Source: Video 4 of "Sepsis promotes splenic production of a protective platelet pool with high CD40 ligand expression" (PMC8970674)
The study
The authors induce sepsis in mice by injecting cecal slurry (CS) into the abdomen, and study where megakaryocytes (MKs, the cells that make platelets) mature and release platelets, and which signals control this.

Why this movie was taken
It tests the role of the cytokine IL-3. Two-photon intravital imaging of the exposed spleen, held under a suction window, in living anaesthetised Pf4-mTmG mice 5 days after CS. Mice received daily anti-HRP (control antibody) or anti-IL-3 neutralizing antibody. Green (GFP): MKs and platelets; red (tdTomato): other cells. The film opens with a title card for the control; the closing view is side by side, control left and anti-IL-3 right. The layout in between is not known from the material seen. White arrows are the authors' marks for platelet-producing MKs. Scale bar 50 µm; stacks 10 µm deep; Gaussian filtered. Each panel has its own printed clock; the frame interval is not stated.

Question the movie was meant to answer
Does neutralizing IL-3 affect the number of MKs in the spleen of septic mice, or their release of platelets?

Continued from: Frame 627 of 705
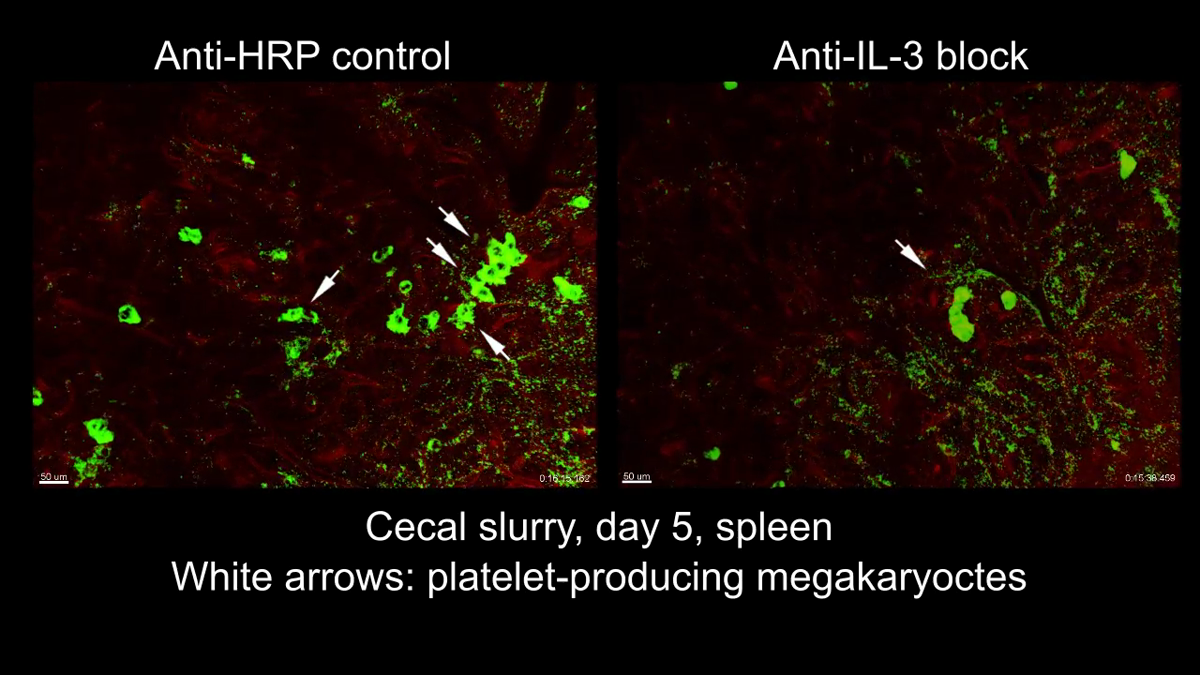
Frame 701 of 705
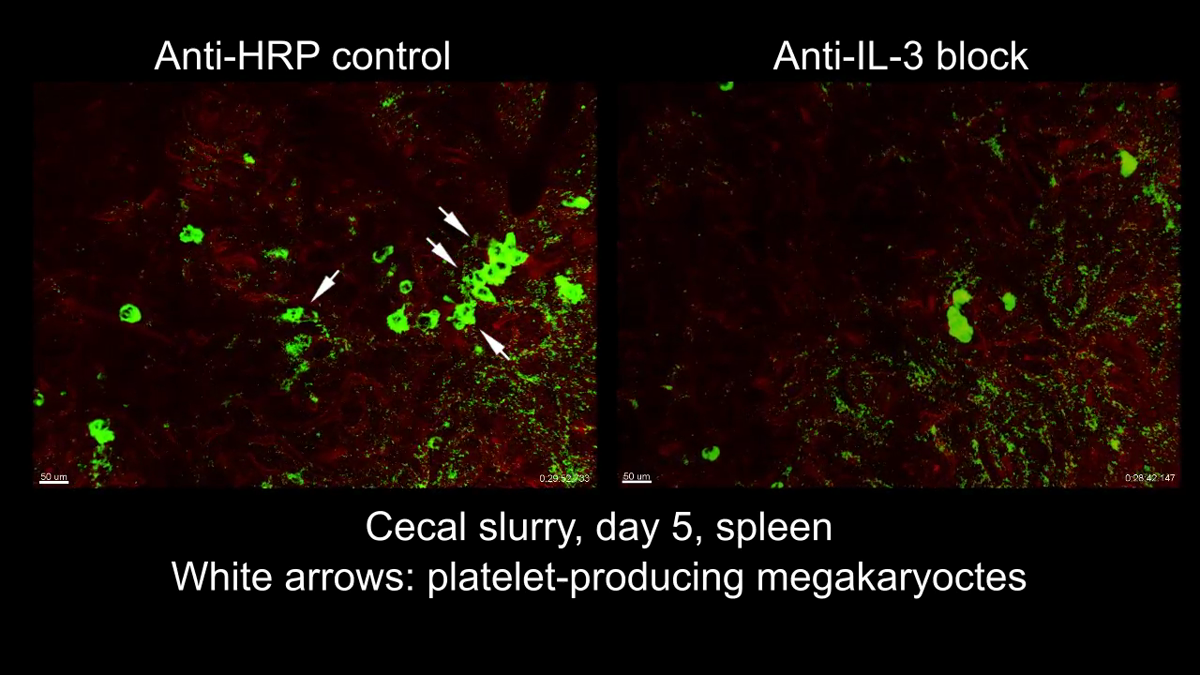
The replayed second half shows the septic spleen still losing probable proplatelet material with IL-3 neutralized, in two phases. The strand along the channel vanishes within about two minutes, while the adjacent megakaryocytes (MKs) and dark channel stay visible, as if flow had carried it off. The short pieces above the chain then thin to specks over about 11 minutes, and the authors remove their arrow at about 27 minutes. The chain keeps its bulk, so its role as parent is unproven, and a slight depth change could hide a thin strand.

In the control, one mesh below the arrowed central MK persists while a beaded chain builds beneath it, and the other mesh and the lacy mass at the lower left keep dwindling. Beads thicken along the cluster's arrowed flank, and a round bead beside the arrowed MK below the cluster gains a tail that reaches that MK. Most other MKs persist.

Overall, the pair suggests that IL-3 sustains splenic MK supply, consistent with its known support of progenitors, rather than being strictly required for release. One field per mouse, replayed, cannot exclude weaker release per MK.

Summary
The septic mouse spleen makes platelets locally: precursors mature into large megakaryocytes (MKs), and some MKs then pay out stored membrane as proplatelets that break into platelets. In Pf4-mTmG mice, membrane GFP marks both MKs and their products.

With IL-3 intact, the control field starts with about 15 to 20 MKs or MK groups, several tightly clustered. Over 30 minutes, the arrowed central MK loses about a third of its imaged area, one lacy MK below it thins to specks, another becomes a mesh with a beaded chain beneath, and a mass at the lower left dwindles. Beads gather along one flank of the cluster, while most MKs keep their bulk. Release is thus probably asynchronous, involving a few cells at a time.

With IL-3 neutralized, about eight MKs are present. Most stay whole over 29 minutes, although two isolated ones dwindle and one emerges. A two-part strand, over 100 µm long beside a channel, shifts toward the chain, breaks at 12 to 14 minutes, fills in, and is lost from the channel wall by about 18 minutes. It is probably a proplatelet, although depth drift affects both fields.

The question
The movie answers partly. Neutralizing IL-3 is associated with two to three times fewer splenic MKs (compare frames 99 and 363, or both panels at 537), consistent with IL-3's known support of progenitors and of MK maturation (PMC10820339). In the study's companion spleen film, a saline field is about as sparse as this anti-IL-3 field, and an untreated septic field is at least as crowded as this control. One field per mouse still cannot exclude uneven sampling.

Less release is visible overall: the authors mark up to four control sites against one under anti-IL-3 (frames 537 to 701). The fall roughly tracks MK number, so fewer MKs could explain much of it. Release per MK remains unresolved because the counts are tiny and depth drift can mimic loss. Probable proplatelet breakup under anti-IL-3 (frames 537 to 701) suggests that IL-3 is not strictly required for release. In the companion marrow film, MKs under anti-IL-3 also carry long processes that the authors mark as platelet-producing.

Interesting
1. MKs may release in two ways: central control MKs lose much of their body, while the cluster keeps its bulk at arrowed edges. This could reflect whole-cell rupture, which IL-1α induces under acute platelet demand in other work (PMC10820339), or death, versus local proplatelet extension. Confidence is moderate to low, given depth drift. Deeper stacks with a vessel dye and a caspase or membrane-integrity reporter would test it.

2. MKs group together in both conditions, as a cluster in the control and a chain under anti-IL-3. They could be clonal or share a niche. The grouping is clear; its cause is a guess. Multicolour lineage tracing and niche staining would separate these, and many fields would show whether IL-3 affects group size.

3. Platelet-sized GFP-positive specks stay abundant under anti-IL-3 despite fewer MKs, probably because the spleen pools platelets made elsewhere. Their abundance is clear, their origin uncertain. Transferring differently labelled platelets would measure pooling, and photoconverting splenic MKs would reveal local output.

